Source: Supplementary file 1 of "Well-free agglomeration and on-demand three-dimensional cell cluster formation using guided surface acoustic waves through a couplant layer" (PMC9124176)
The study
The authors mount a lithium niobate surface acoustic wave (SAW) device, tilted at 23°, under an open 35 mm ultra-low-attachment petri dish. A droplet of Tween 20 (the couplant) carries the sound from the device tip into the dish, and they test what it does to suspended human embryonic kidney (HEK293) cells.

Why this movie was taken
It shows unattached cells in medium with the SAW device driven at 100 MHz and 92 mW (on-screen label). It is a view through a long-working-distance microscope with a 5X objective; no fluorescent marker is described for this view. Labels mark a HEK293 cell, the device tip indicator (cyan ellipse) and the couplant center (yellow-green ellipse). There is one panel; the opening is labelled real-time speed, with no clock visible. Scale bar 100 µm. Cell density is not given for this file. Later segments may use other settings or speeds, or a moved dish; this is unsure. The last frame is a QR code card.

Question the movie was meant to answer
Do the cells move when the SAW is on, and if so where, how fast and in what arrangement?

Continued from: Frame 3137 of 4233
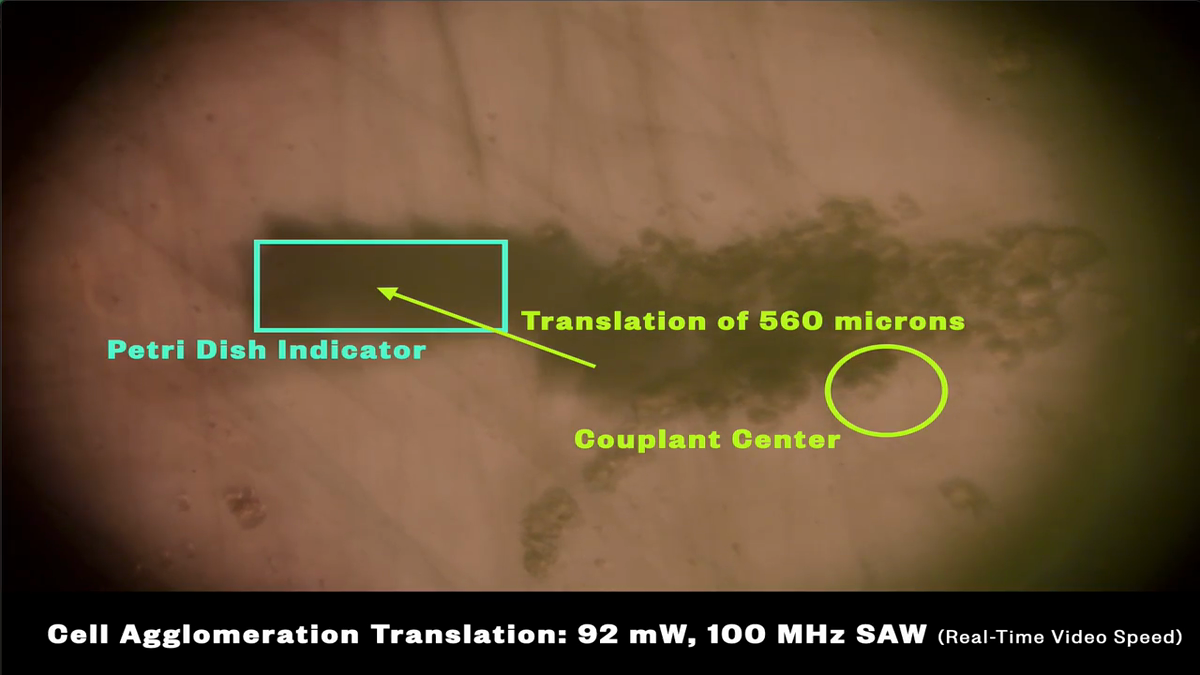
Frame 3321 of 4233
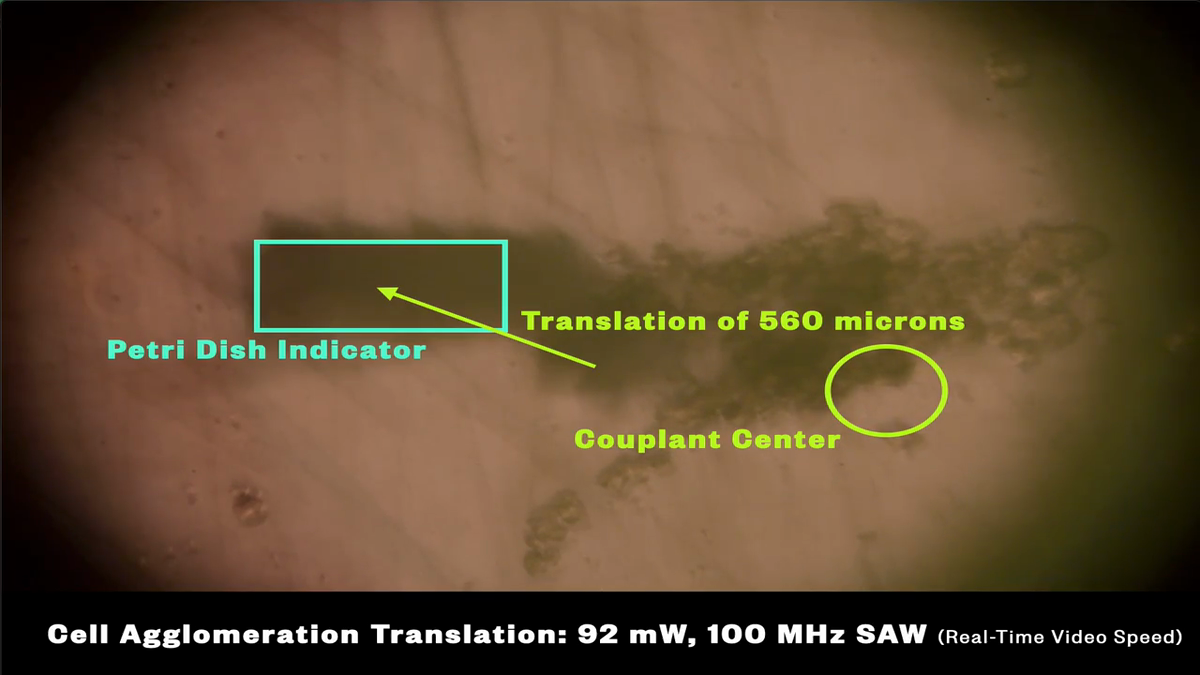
The flow is still drawing the HEK293 aggregate toward the sound source, but slowly. Its upper margin creeps 15–20 µm at both ends alike, while the lower margin advances about 40 µm, so the mass moves largely as one with its underside leading. The smooth dark lobe next to the dish indicator stays put, shows no cell texture and keeps a constant darkness, so it is probably part of the dish mark rather than cells lagging behind. The pale gap widening beside it is the aggregate leaving the mark, not packing that loosens. Faster travel of the lower margin could reflect stronger inflow or less friction there.

A free clump on the far side travels diagonally inward to the lower edge of the marked center at about 30 µm/s (assuming 30 frames per second), then stalls there for the rest of the interval. While unattached, it reports the inflow more directly than the aggregate does. Its path from the opposite side supports convergence near that point and makes one-way drift unlikely; its stall suggests that inward drag is nearly balanced there. It has not yet docked, and much of the aggregate remains off-center.

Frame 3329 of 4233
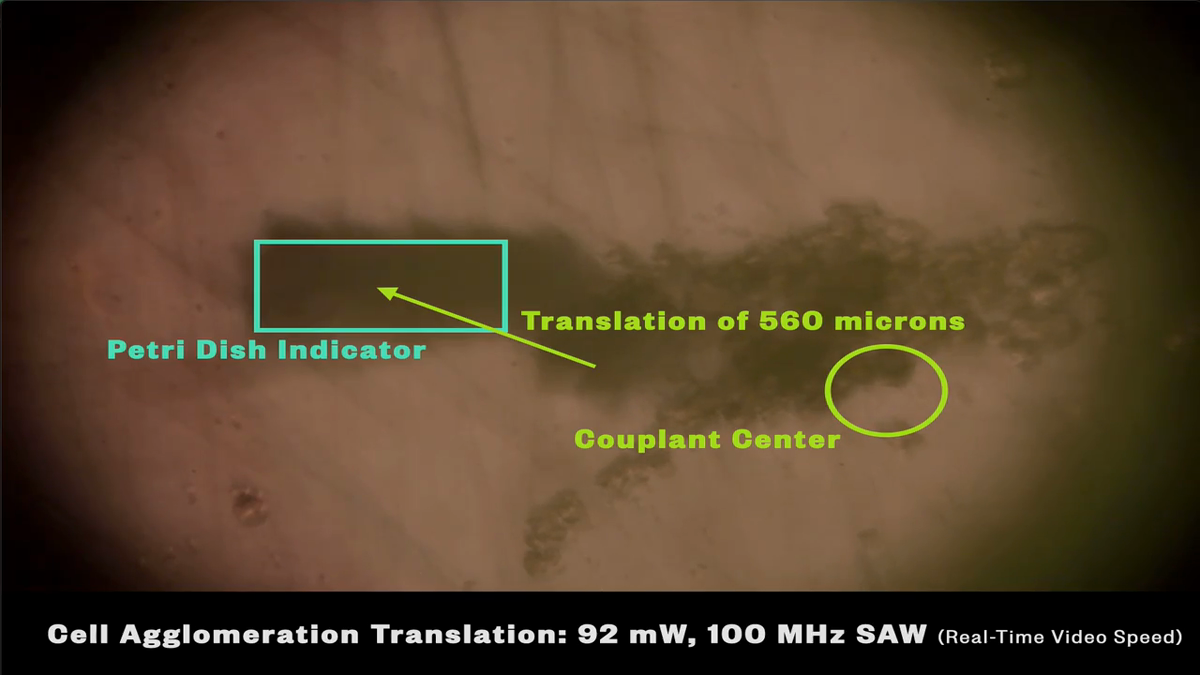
The HEK293 aggregate and the cells around it show no resolvable movement over these eight frames. The lower lobe still reaches into the marked couplant center, the free clump still sits undocked and stalled at its lower edge, and the trailing string holds its position. This does not mean the flow has stopped: even at the roughly 30 µm/s the free clump showed before it stalled, about a quarter of a second (assuming 30 frames per second) would carry it only some 8 µm, less than one cell diameter.

The drawn labels dim along with the cells, so the darkening is probably an editing fade rather than a change in the cells or the sound. If the segment ends here, it leaves the aggregate partly re-centred: inflow has drawn its lower side toward the source, but much of the mass remains off-center, and whether it would finish the return is untested.

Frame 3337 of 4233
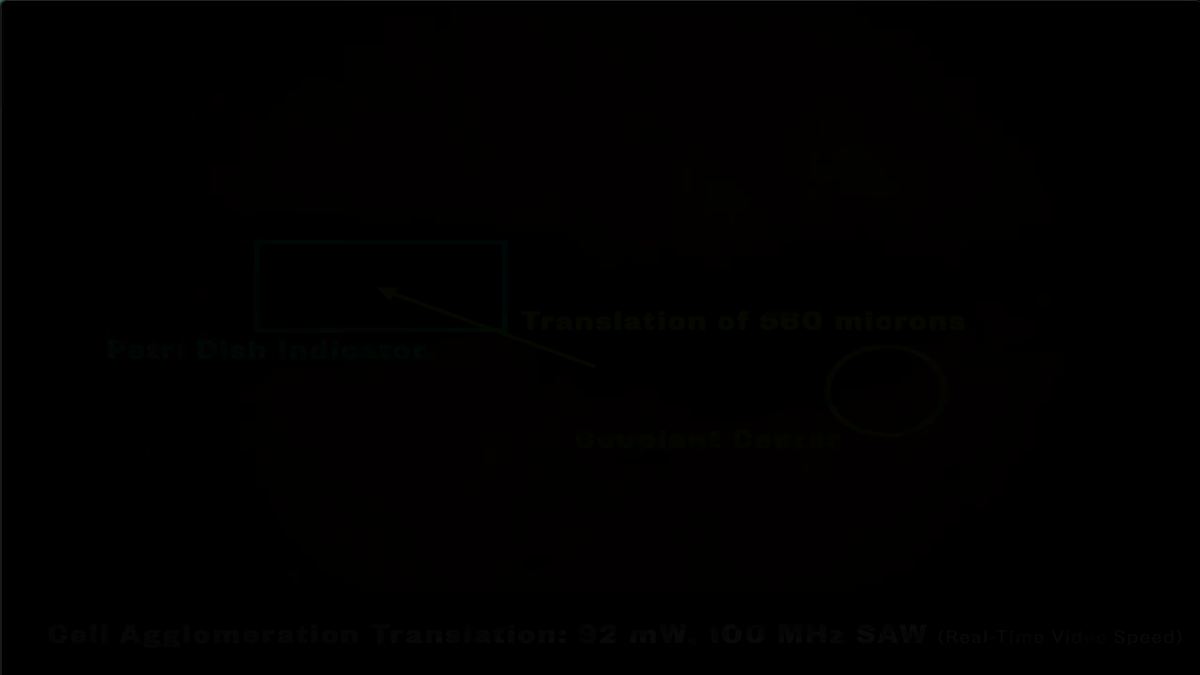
The HEK293 aggregate shows no interpretable change here, because cells, background and drawn labels all fade almost to black together, which confirms the editing fade I suspected. Brightened, the dim frame keeps only a coarse dark band running from the dish indicator toward the couplant center, consistent with the aggregate staying where it was. Individual cells and the free clump below the center can no longer be followed, so neither docking nor a resumed or stopped flow can be judged.

The segment therefore ends with re-centring unfinished. The cells rode with the dish during its fast displacement, then the aggregate slipped back over the floor, its near-indicator end by roughly 150 µm or more and its far end by less. That favours gathering set by the source's position over permanent attachment to the floor. It does not show whether the whole aggregate would eventually return, or whether cell-cell bonds would hold it together once the sound stopped.

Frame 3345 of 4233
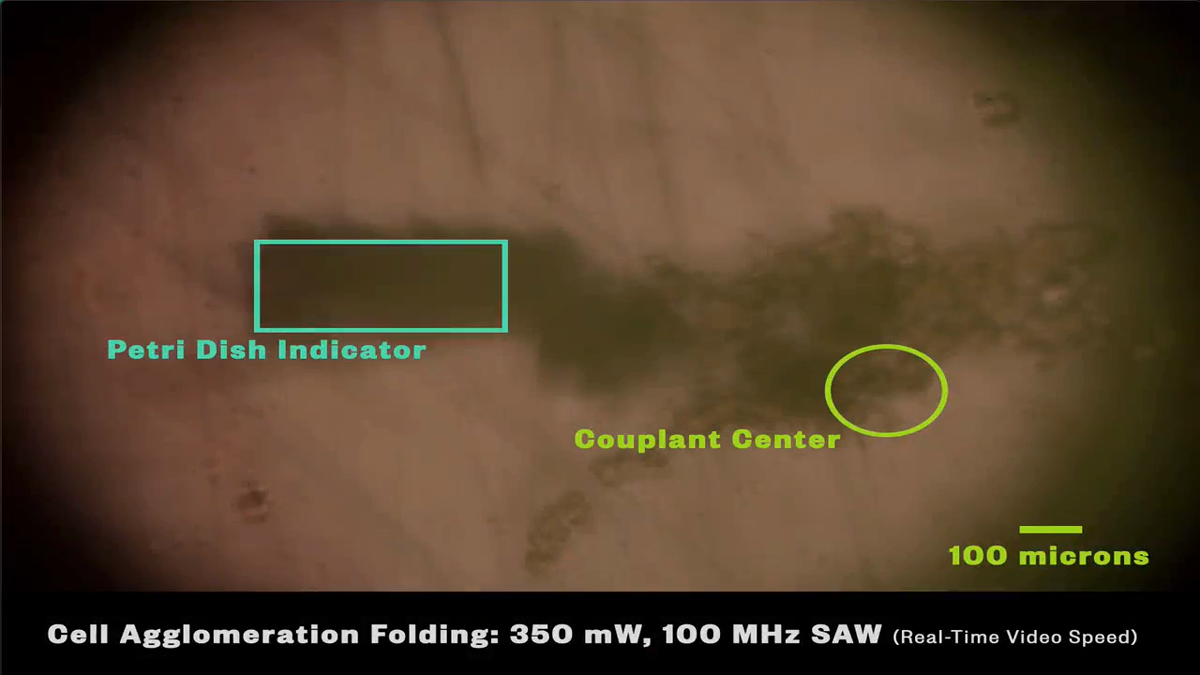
The HEK293 aggregate enters a new segment, titled "folding" and labelled 350 mW, still as a long, unrounded mass off to one side of the sound source. Its cells now lie clear of most of the smooth dark lobe beside the dish indicator, which is left as bare dish mark, and the mass looks looser than before. It extends well past the couplant center, with one lower lobe reaching the marked center and a loose string still trailing below. The far-left clump and indicator remain in place, so this is probably the same dish, but the changed outline means that some unrecorded time has passed and no movement can be timed across the cut.

Streaming speed generally rises roughly in proportion to acoustic power when flow is slow, so a nearly fourfold increase could strongly increase drag on the cells. Stronger inflow might bend the outlying arms toward the source if cell contacts hold, or shed pieces if they do not. That would test cohesion better than the earlier partial re-centring, but one frame cannot show whether the higher power is acting yet.

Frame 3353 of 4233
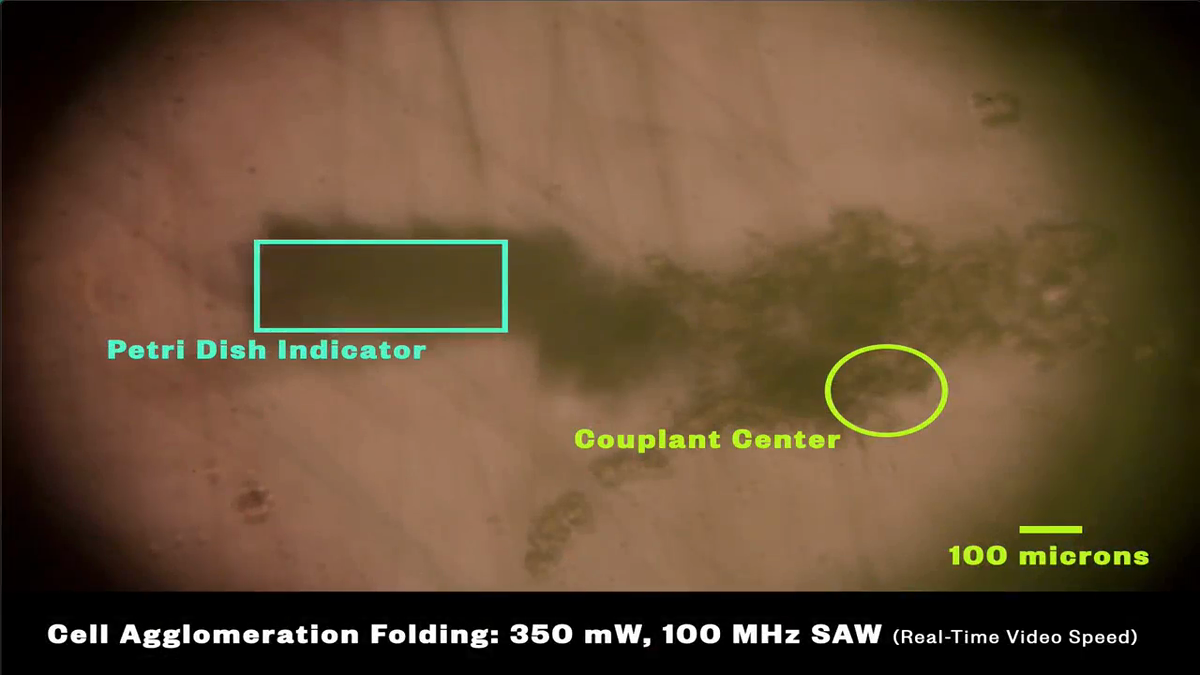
The HEK293 aggregate has not visibly moved in these eight frames: its long arm past the couplant center, its lower lobe at the marked center and the loose string below all keep their positions, as do the far-left clump and the dish indicator. Cells and drawn labels brighten together, so this is an editing fade-in rather than a change in the cells.

The stillness is only weakly informative. At the earlier 25–50 µm/s, a quarter of a second (assuming 30 frames per second) would carry free cells only about 7–13 µm. If streaming had already risen with power, nearly fourfold, free cells near the source might have moved some 25–50 µm, which should be noticeable. The stronger drive therefore may not be acting yet, the flow may still be building, or packing and floor friction may be resisting it. No folding has begun, so this pose serves as the starting shape.

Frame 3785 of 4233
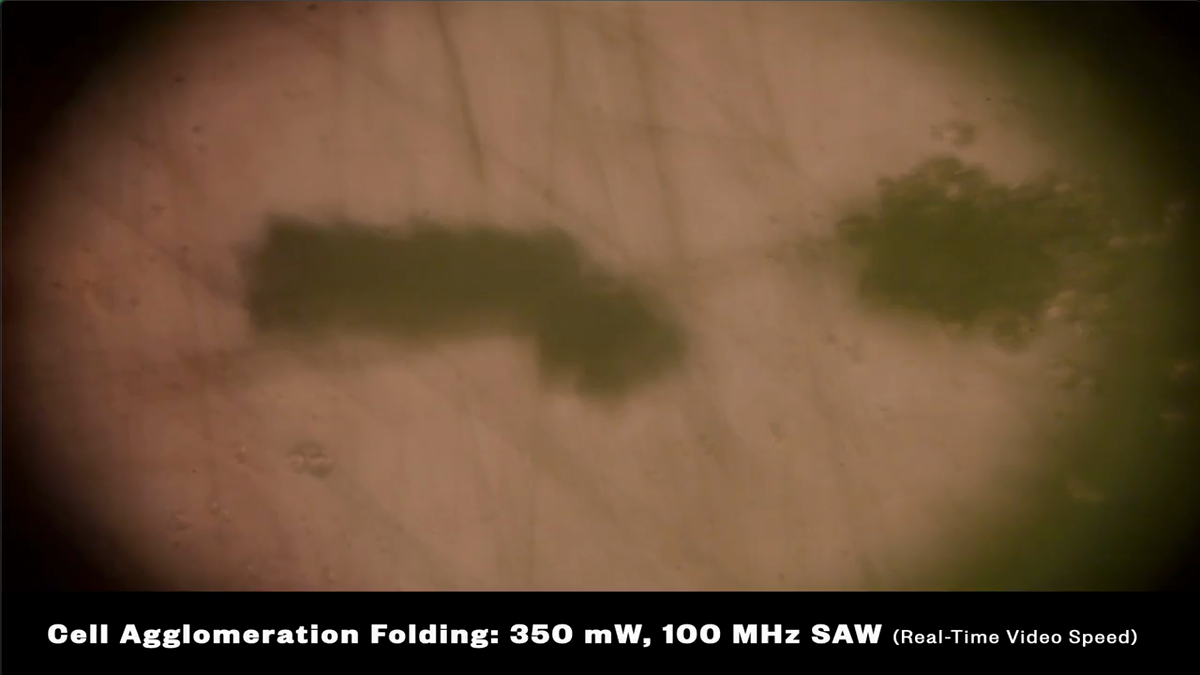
Stronger streaming has folded the HEK293 aggregate into a dense clump. For a few seconds it changed little while a clump from below docked. The lower lobe then rose against the long arm, and the end nearest the dish mark swept over the rest in about one second. A clump left from the trailing string chased it at up to roughly 300–350 µm/s (assuming 30 frames per second), nearly tenfold the earlier speeds, and docked. The visible length roughly halved, and the darker mass suggests cells stacking over one another. This is far too fast for actomyosin compaction. Few pieces stayed behind, consistent with flexible cohesion, though converging flow alone could do the same.

The outline then held for several seconds before its near edge frayed slightly outward again, so the packing is not rigid. Clumps from above approached. Even the far-left clump crept inward by about 100 µm, partly during the fold and partly at the end, so capture reaches farther. The mass sits about 250 µm from the formerly marked couplant center, so gathering may focus elsewhere at this power. The oblique dark lobe beside the dish indicator never moved, as expected of a mark on the dish.

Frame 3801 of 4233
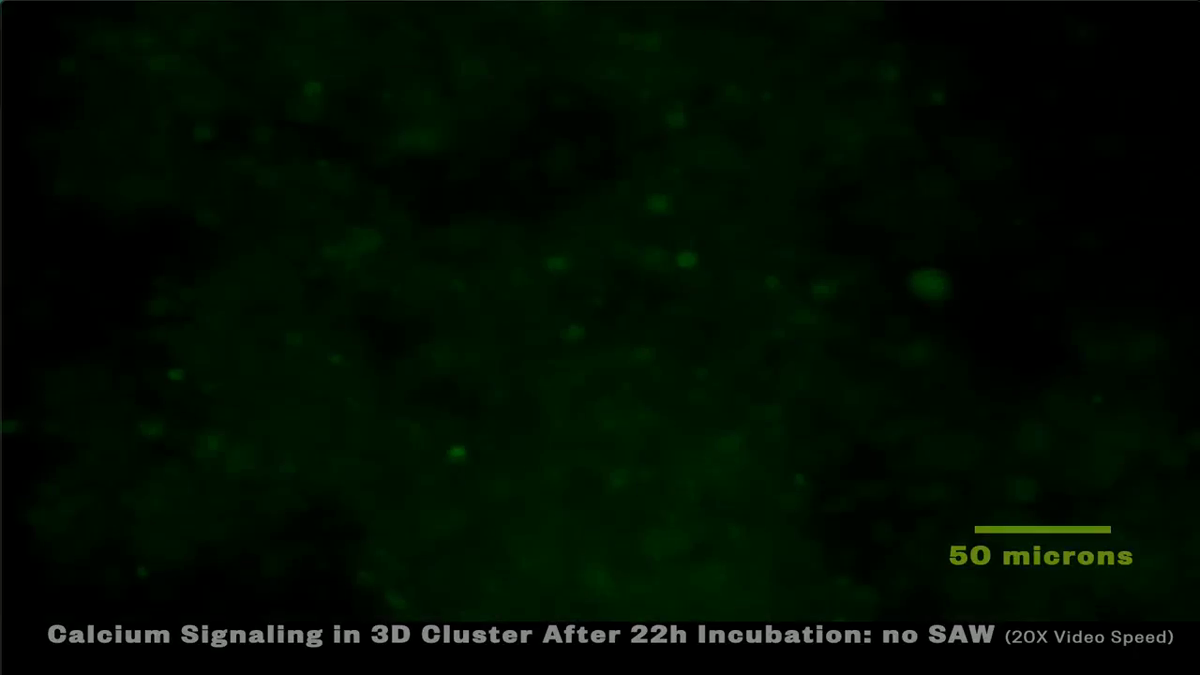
The HEK293 cells are now shown in a different state: a 3D cluster after 22 h of incubation, imaged for calcium without sound. The folded aggregate had not visibly changed before the cut, and whether this is the same aggregate is unknown. "No SAW" could mean the sound is off during imaging or an unexposed control.

The title implies a calcium indicator, though none is named. Most of the cluster is dim and diffuse, as expected if most cells hold low resting cytosolic calcium, with out-of-focus layers adding haze. Scattered spots, mostly under 10 µm and one about 15 µm, are brighter. These may be cells releasing calcium from the endoplasmic reticulum through IP3 receptors, but damaged cells or uneven dye loading would look similar.

The view is still fading in, so brightening is not evidence of a calcium rise. Transient flashes would favour signalling; steady brightness would favour damage or loading. Twenty-two hours is ample for cadherin bonding, but shared signalling remains untested.

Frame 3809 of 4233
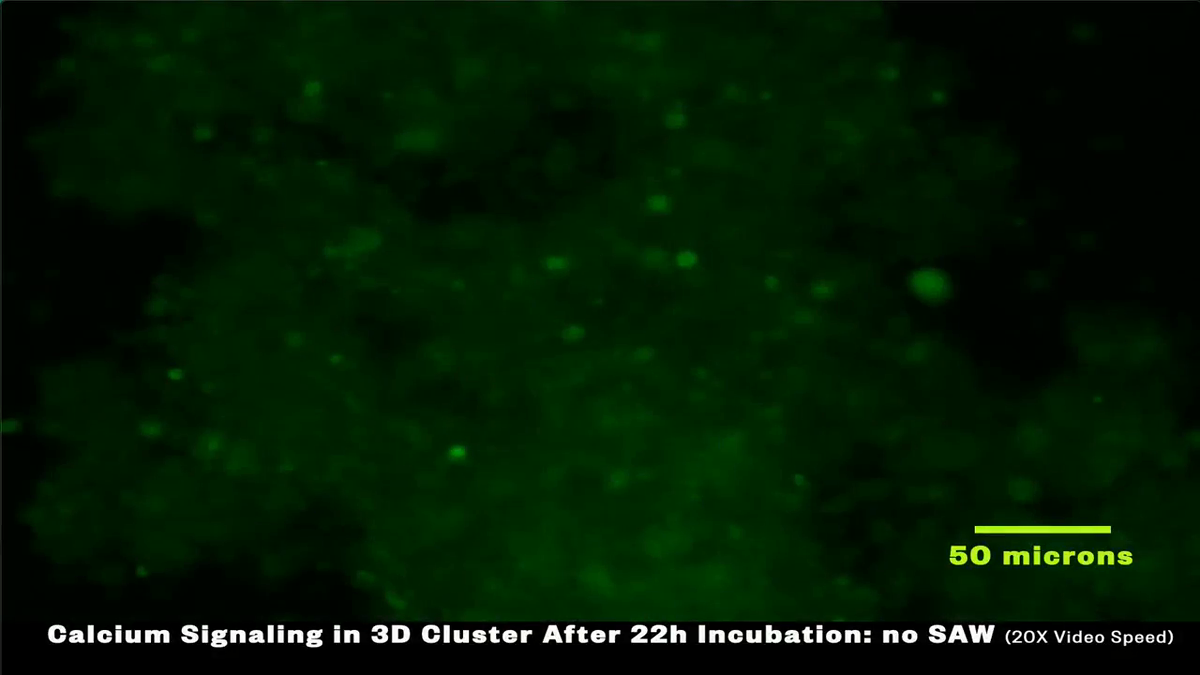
The HEK293 cluster shows no separable calcium event yet: the same scattered bright cells keep their positions, and they brighten along with the cluster body and the drawn labels as the fade-in ends. At the labelled 20X speed, these eight frames cover about 5 s (assuming 30 frames per second). Calcium transients in HEK293 cells often last tens of seconds, so steady spots here cannot distinguish signalling from damage or uneven dye loading. The bright, round body of about 15 µm beside a cell-free gap is whole-cell sized; many smaller spots could be parts of cells, debris or cells partly out of focus.

The fuller exposure shows diffuse signal across a mass some 400 µm wide, so most of its cells probably carry the indicator. Its edges are ragged and notched rather than smooth, so cadherin- and actomyosin-driven rounding appears incomplete at 22 h, although this single optical view cannot show its depth.

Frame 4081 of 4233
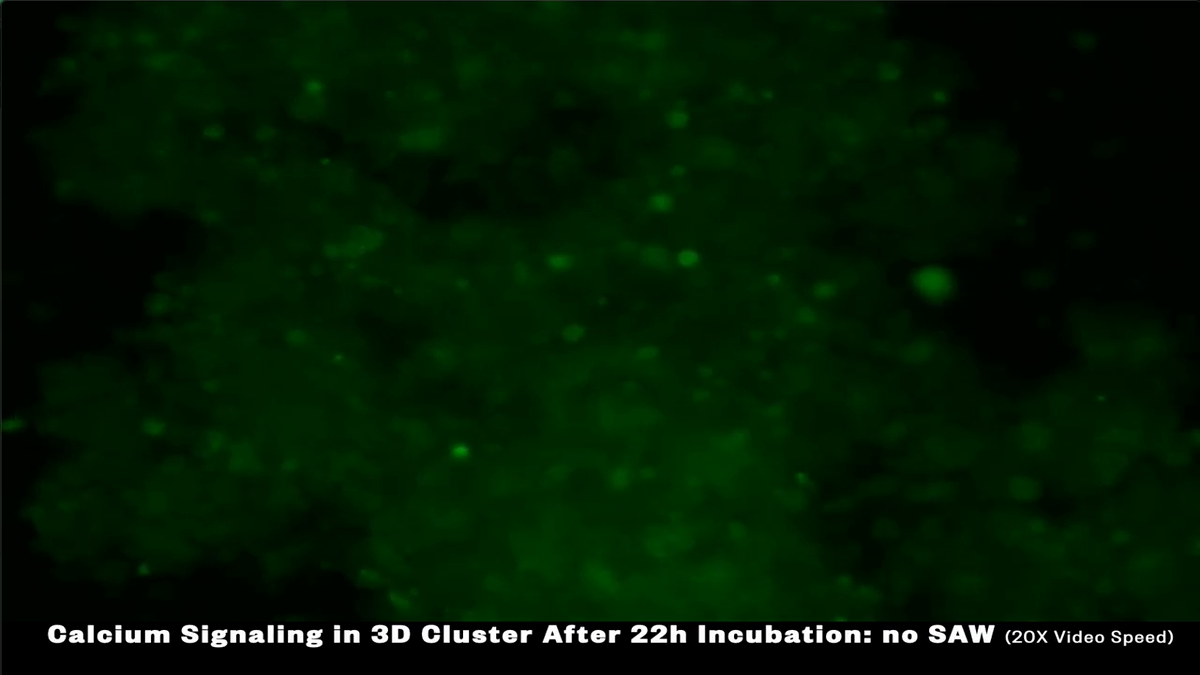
A calcium rise now spreads through a group of HEK293 cells in the upper left lobe, the segment's main event. It starts as a bright patch about 40–50 µm across, then moves outward from cell to cell while the starting cells dim, reaching cells some 80 µm away about 10 s later (20X label, assuming 30 frames per second). The front travels at very roughly 5–10 µm/s and dies out, leaving the rest of the cluster unchanged; each region recovers within about 15 s. The cells light up in place, so a passing out-of-focus body is unlikely. The same sequence returns at exact intervals, with every other spot resetting too, so this is one recording of about 37 s replayed several times, not a repeating oscillation.

IP3-driven release passed on through gap junctions, or through ATP acting on P2Y receptors, could explain the spread. In other cells both routes can give waves near 7 µm/s [PMC12153901], so speed cannot separate them. With no sound acting, the wave is probably spontaneous. Other cells are not all steady: a small spot at the left edge fades through the recording, and a body near the right margin brightens near its end. The larger round body by the gap only drifts slightly. The ragged cluster otherwise keeps its shape.

